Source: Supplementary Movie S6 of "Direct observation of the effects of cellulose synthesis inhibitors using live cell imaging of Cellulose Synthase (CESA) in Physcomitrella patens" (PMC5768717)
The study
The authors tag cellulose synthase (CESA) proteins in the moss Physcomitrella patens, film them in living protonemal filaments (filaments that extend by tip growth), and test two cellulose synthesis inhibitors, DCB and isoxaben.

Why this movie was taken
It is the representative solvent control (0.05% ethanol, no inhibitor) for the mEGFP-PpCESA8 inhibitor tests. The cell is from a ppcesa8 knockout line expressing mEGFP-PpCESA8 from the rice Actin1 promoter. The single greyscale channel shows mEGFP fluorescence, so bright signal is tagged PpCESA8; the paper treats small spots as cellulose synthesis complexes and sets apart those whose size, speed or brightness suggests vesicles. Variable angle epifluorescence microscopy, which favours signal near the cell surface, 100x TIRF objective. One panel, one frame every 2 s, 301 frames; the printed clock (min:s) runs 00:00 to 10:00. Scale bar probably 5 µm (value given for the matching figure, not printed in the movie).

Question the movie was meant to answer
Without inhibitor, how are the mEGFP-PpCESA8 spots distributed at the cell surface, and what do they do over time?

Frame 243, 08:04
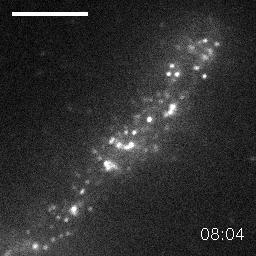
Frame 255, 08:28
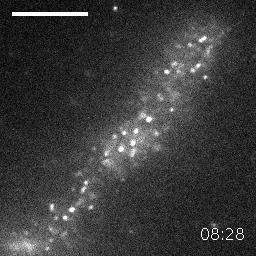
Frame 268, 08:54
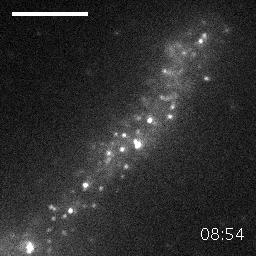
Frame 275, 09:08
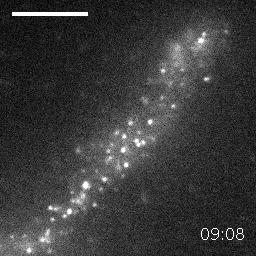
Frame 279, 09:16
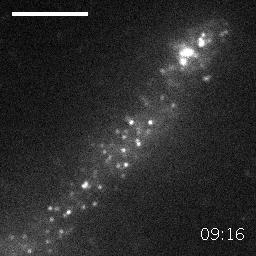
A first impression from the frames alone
New PpCESA8 spots arrive, stand still, then start to travel. Seen: a spot switches on at 07:58, hardly moves for about 45 s or more, then travels crosswise at about 0.35 µm/min until 10:00. The tracking summary found the same ordering among 43 arrivals: first 15 s steps of about 0.05 and 0.03 µm, later 0.08 µm, against 0.10 µm for established spots. Established: Arabidopsis complexes pause 60-90 s on insertion (PMC8745698). Inference: moss CESA insertion has a comparable tethering or activation step. The background does not describe one.

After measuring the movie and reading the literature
Moss cellulose makers often wait before moving
In two untreated moss cells, 50 of 72 newly arrived, lasting spots of cellulose synthase stayed near their landing place for at least 20 seconds before gliding off, as cellulose-making complexes are already known to do in Arabidopsis.

What cannot be tested comes first: no marker of vesicles, exocyst or membrane was imaged, so the cause of any delay is unknown, and each inhibitor is represented by one CESA8 cell.

Cellulose synthase complexes glide in the plasma membrane as they make cellulose. In Arabidopsis, a delivered complex first stands still, on average 81 s. Does a moss complex do so?

The first reader's spot does. It is absent at 07:56, present at 07:58, sits within about a pixel for some 45 s, then glides at 0.34 µm/min. The tracker reproduces the paper's control, DCB and isoxaben speeds, so it can see motion and its absence.

Of 26 abrupt arrivals that lasted about 90 s or more, 19 ran after a fitted delay of at least 20 s; the median among the 23 that ran was 28 s. In a second untreated CESA8 cell it was 31 of 46, with a median of 45 s among 34 runners. Moving established spots show such a delay in 8 of 79 and 10 of 111 segments. Track ends do not slow, and the delay is visible in raw kymographs.

Three results narrow this. Early motion is often small and undirected rather than nil: only 15 of 26 and 23 of 46 arrivals stayed below 0.15 µm/min over 44 s. In the main cell, 22 of 47 abrupt arrivals lasted under 90 s and most of those moved, so how usual the pause is remains open. And the two control cells differ in pause length (all).

With inhibitors, spots still switched on (6 to 11 per cell), made small settling shifts, then mostly stood still: 3 of 17 ran, against 57 of 72 in controls. Delivery without departure fits, but the paper already reports that these drugs stop movement, so this adds little independent weight. CESA5 gave weak support in one movie and was untestable in another.

The best reading is delivery, a tethering or start-up interval, then synthesis-driven travel. The order of events is seen; tethering versus activation is not, and no brightness or width step marks fusion.

The source paper does not describe the delay, and its end-to-end speeds would hide it, but its Fig. 2f kymograph shows near-vertical starts without comment. The Arabidopsis sequence is well described; I found no moss report in my searches. What remains new is a moss case, in two cells, with a possibly shorter delay.

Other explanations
1. Tracking or track-edge artefact: about 5%. Against: track ends do not slow, moving established segments show the delay in 8/79 (S6) and 10/111 (S2), kymographs show it directly.
2. Selection of long-lived tracks: cannot create the delay within counted tracks, but inflates how usual it is. In S6 22/47 abrupt arrivals lasted under 90 s and most of those moved (15/22 at least 0.15 µm net); in S2 7/51. So frequency is unsettled.
3. Two complexes leaving in opposite directions, giving a still centroid: about 5%; explains some events (fork in Fig. 2f). Round arrivals pause as long (28 and 50 s).
4. Ordinary stalling: about 3%; same established-segment control.
5. Dim complexes already moving, then brightened or re-linked: present in the looser set; reduced by the strict rule.
6. Vesicle waiting below the membrane, with no activation delay: not excluded, inside the preferred class, about as likely as an added activation step.

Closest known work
Nearest: PMC8745698 (opened). Arabidopsis YFP-CESA6 hypocotyl: arrival, pause 81 ± 31 s (n=87), steady run, 12% failed insertions; tethering, docking, fusion and possibly activation proposed. Same sequence. What is left as new: its occurrence in a moss protonemal cell, with shorter fitted delays in two cells (28, 45 s); their events needed a pause over 15 s, so durations are not directly comparable. PMC10656550 (opened): Arabidopsis compartments deliver CSCs that then move steadily. PMC5678151 (search result only): Brachypodium CESA motility. PMC11641006 and PMC12241271 (keyword passages only): moss cellulose, no insertion dynamics found. PMC5768717 is the source.

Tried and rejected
Needed tests that cannot be run here: exocyst or membrane-marker co-imaging; more cells per drug; arrivals before and after drug in one cell. Run: established-segment null, track-end control, strict arrivals, kymographs, inhibitor cells, short-lived arrivals. Against the reading: no brightness or width step at run onset; no significant pause-brightness correlation (rho 0.21, 0.10); under inhibitors early apparent speed is 0.18-0.19 µm/min, higher than late (0.08-0.10), with small settling shifts visible in kymographs, so arrivals there are not still at first; pause length differs between the two control cells; in the unfiltered S2 comparison early steps did not differ from "established" objects (p 0.56), because that set included the printed clock and slow objects; using movers only gave 10/111. CESA5 in S3 too crowded.

